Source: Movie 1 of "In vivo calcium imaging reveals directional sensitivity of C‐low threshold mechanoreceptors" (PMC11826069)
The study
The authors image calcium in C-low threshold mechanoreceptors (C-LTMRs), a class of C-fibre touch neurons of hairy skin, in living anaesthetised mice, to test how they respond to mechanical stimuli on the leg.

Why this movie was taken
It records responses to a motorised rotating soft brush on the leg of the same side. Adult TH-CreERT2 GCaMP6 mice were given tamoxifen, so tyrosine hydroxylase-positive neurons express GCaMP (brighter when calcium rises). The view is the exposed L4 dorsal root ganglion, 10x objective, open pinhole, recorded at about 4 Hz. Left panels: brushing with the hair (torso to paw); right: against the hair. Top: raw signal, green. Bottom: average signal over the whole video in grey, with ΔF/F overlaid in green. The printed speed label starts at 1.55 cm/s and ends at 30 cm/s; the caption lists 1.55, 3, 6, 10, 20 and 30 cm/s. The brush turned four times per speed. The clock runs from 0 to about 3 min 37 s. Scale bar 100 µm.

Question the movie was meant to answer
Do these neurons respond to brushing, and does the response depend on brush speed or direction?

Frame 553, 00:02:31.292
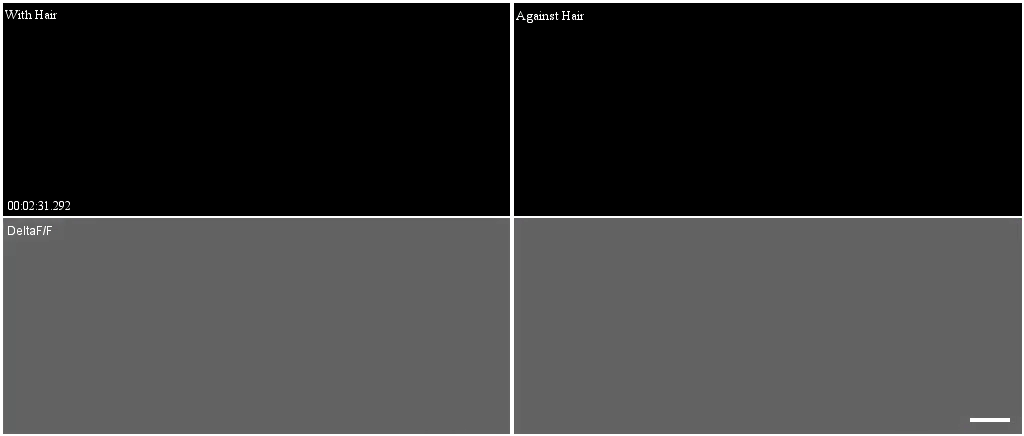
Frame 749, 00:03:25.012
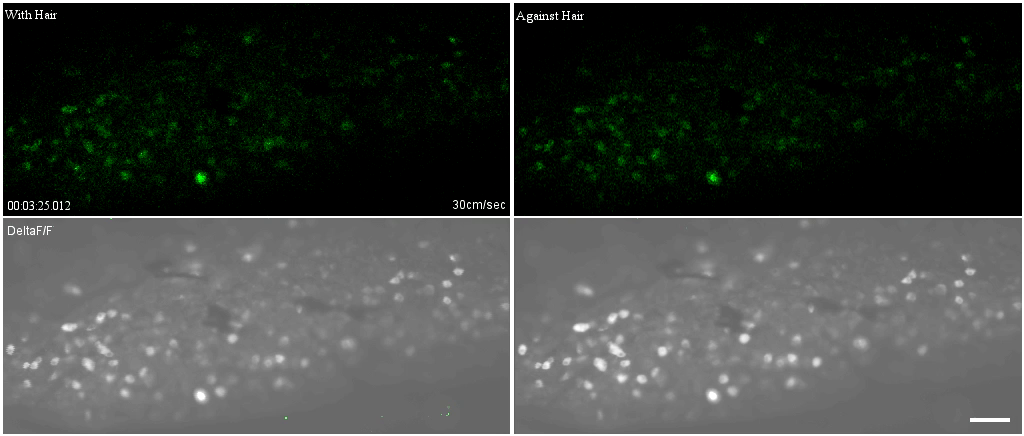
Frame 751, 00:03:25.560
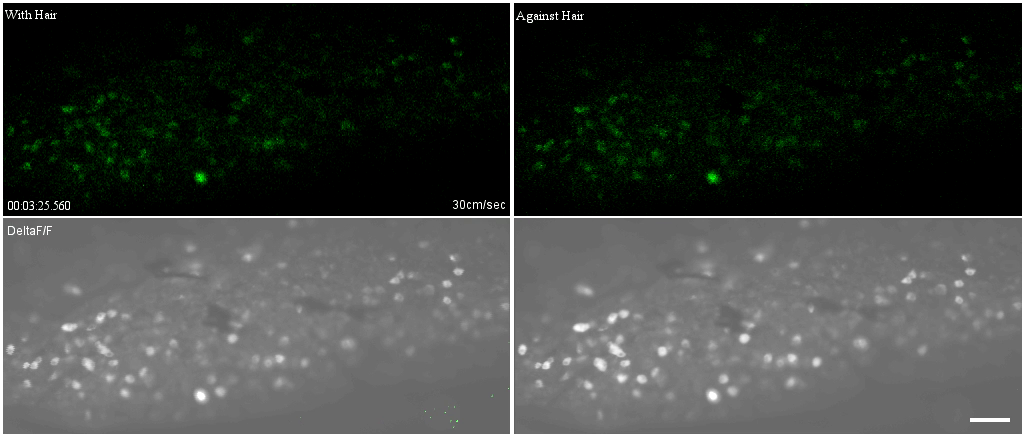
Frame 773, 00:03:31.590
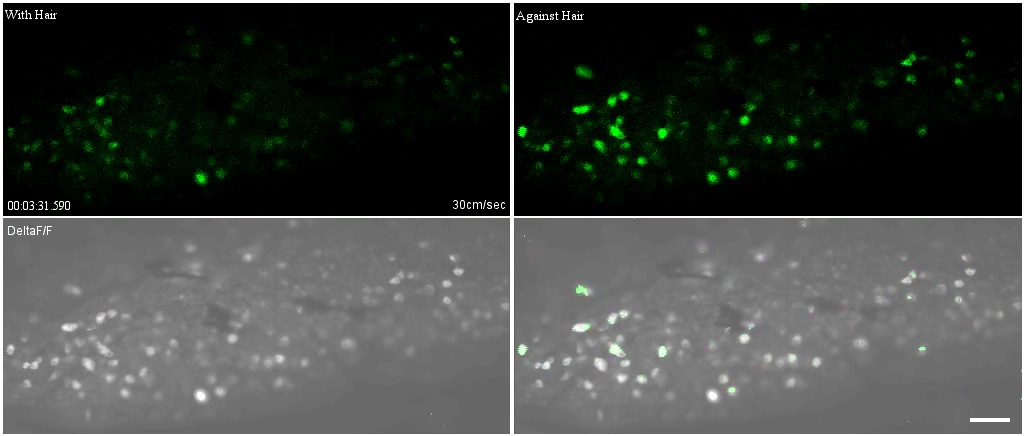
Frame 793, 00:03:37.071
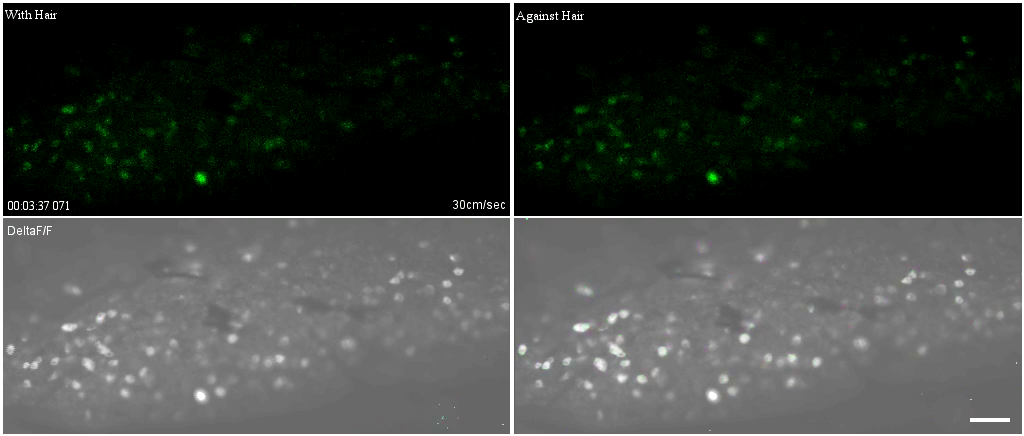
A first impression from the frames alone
C-LTMRs become direction-selective as a population only when the brush is fast. Seen: at 1.55 cm/s the same dozens of somata reach nearly equal first-wave brightness in both directions. At 20 and 30 cm/s most still respond against the hair, while only a minority respond, weakly, with it (frames 770 and 773). Earlier notes put the peak ratio at about 1.5 at 6 cm/s, 2 at 10 and 3 to 4 at 20 and 30. Established: C-LTMR endings surround hair follicles, and C-tactile afferents usually prefer slow strokes. Inference: a strong response to a 30 cm/s brush against the hair does not fit a simple slow-touch detector. Speed preference may depend on how far the hair bends, with fast bristles gliding over hairs lying their way and bending opposed ones. The fixed speed order, calcium summation and a single pair of recordings limit this.

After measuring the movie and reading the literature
Brush-direction gap widens as brushing gets faster
In this one mouse, touch neurons respond almost equally to the first slow brush stroke in either direction, while with fast brushing 80 of 87 respond more when the brush moves against the hair, a trend the paper's own figure already plots across ten mice.

First the limits: no test of hair bending, brush force or interleaved direction is possible here, and a run-down matched comparison came out partly against the claim.

C-LTMRs are unmyelinated touch neurons whose endings surround hair follicles and which usually prefer slow strokes (established). The first reader proposed that they become direction-selective only when the brush is fast.

A wider gap at speed is really in the pixels. Of 87 cells in one ganglion, 57 responded more against the hair at 1.55 cm/s, 75 at 20 and 80 at 30 cm/s. Taking the best of all passes, the ratio of means was 1.10 when slow, 4.25 at 20 and 3.78 at 30, and at 30 cm/s 66 cells still responded against the hair but 28 with it. The field does not drift and quiet windows give few false responders.

The word 'only' is wrong. The ratio reaches 1.55 by the fourth slow pass. The first 6 cm/s pass is no more selective than that pass (46 of 87 cells higher), and the first 10 cm/s pass only slightly more (54 of 87); the early 20 and 30 cm/s rise does exceed it (60 and 61 of 87). Slow peaks are often clipped by the display. Among 39 cells never clipped, the relative trend survives (30 of 39 at 30 cm/s), but their absolute gap is not clearly larger, they show no excess over slow pass 4, and only 20 of 39 respond against the hair at 30 cm/s. The movie is spliced and speed order was random, so printed order is not proven delivery order.

The simplest reading is an against-hair advantage at every speed, on a drive that falls with speed and repetition, so that fast strokes along the hair drop near threshold first. Fused passes may add calcium at 20-30 cm/s. Greater hair bending is plausible and is the authors' first suggestion, but is inference.

The source paper already holds this. It reports the preference at every speed; Fig 3A shows the slow-equal, fast-unequal images; Fig 3F, read by eye, shows about 60 versus 68% responders when slow and 17-20 versus 48-54% when fast in ten mice. The peak interaction was not significant. Only the wording, that fast-stroke rejection is weaker against the hair, is unstated. The other movie cannot test it, and searches found no separate C-LTMR report.

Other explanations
1. Constant offset on a falling drive, with a detection threshold. For: by-eye Fig 3C gaps about 70, 65, 65, 60, 110, 60 delta F/F, nearly constant except 20 cm/s; peak interaction not significant; never-clipped cells' absolute gap not clearly larger when fast (22 of 39). Against: in all cells the absolute gap grows (68 and 64 of 87 at 20 and 30), though slow peaks are clipped. About 60% sufficient for the cohort peak data.

2. Different run-down in the two separately recorded directions. For: ratio climbs within the 1.55, 3 and 6 cm/s blocks; slow pass 4 is already as selective as the first 6 cm/s pass (46 of 87 higher, p=0.92) and, in never-clipped cells, as the early 20-30 cm/s rise. Against: early 20 and 30 cm/s rise exceeds slow pass 4 in 60 and 61 of 87; ratio resets at 3 cm/s and against-hair responses recover at 20; speed order was random. About 25% as main cause.

3. Calcium summation of fused passes at 20 and 30 cm/s. For: plateau and non-monotonic rise. Against: ratio already 2.5 at 10 cm/s in all cells, where passes are resolved. At 2-frame sampling a single fast pass cannot be isolated. Amplifier; about 15% as sole cause.

4. Different brush force or contact between motor polarities. Not measured; about 25% as main cause.

5. Drift, noise or panel scaling: rejected. Clipping: distorts size of the slow gap but does not create the relative trend.

Percentages overlap because causes can combine.

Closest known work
Nearest: PMC11826069, the source (opened). Same data, same preference, speed-resolved plots. What is left is only the wording: that rejection of fast strokes is weaker against the hair.

PMC12369303 (opened at passages): human C-tactile afferents, all 15, fire to deflection of hair against growth; the opposite direction was not tested. It cites the source for directional sensitivity and Greenspan 1992 (velocity and direction in feline hairy-skin mechanoreceptors), which I could not open.

PMC9586547 (opened at passages): Nav1.7 in C-LTMRs and human brush-speed ratings; no direction comparison in those passages.

Not opened: PMC6187043 (abstract), directional D-hair receptors in mouse glabrous skin; PMC9721307 (abstract), angular tuning of rat whisker afferents; Rutlin 2014, known only as cited in a check, Adelta-LTMRs prefer caudal-to-rostral deflection.

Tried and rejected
Drift: 0 px in all blocks. Noise: 0-7 false responders of 87. Clipping as the sole cause: never-clipped cells keep the relative trend, but not a clear absolute one. Pre-matched unclipped subset: 10 cells, too few to carry weight; 7, 8 and 10 of 10 larger against the hair at 10, 20 and 30 cm/s. Run-down matching weakens the claim at 6 and 10 cm/s and in never-clipped cells. Movie 2: sparse punctate responses, no whole-population wave, not a direction test. Frames are every second one (about 0.55 s), so fast peaks are under-sampled in both directions. Some searches returned nothing on this question.

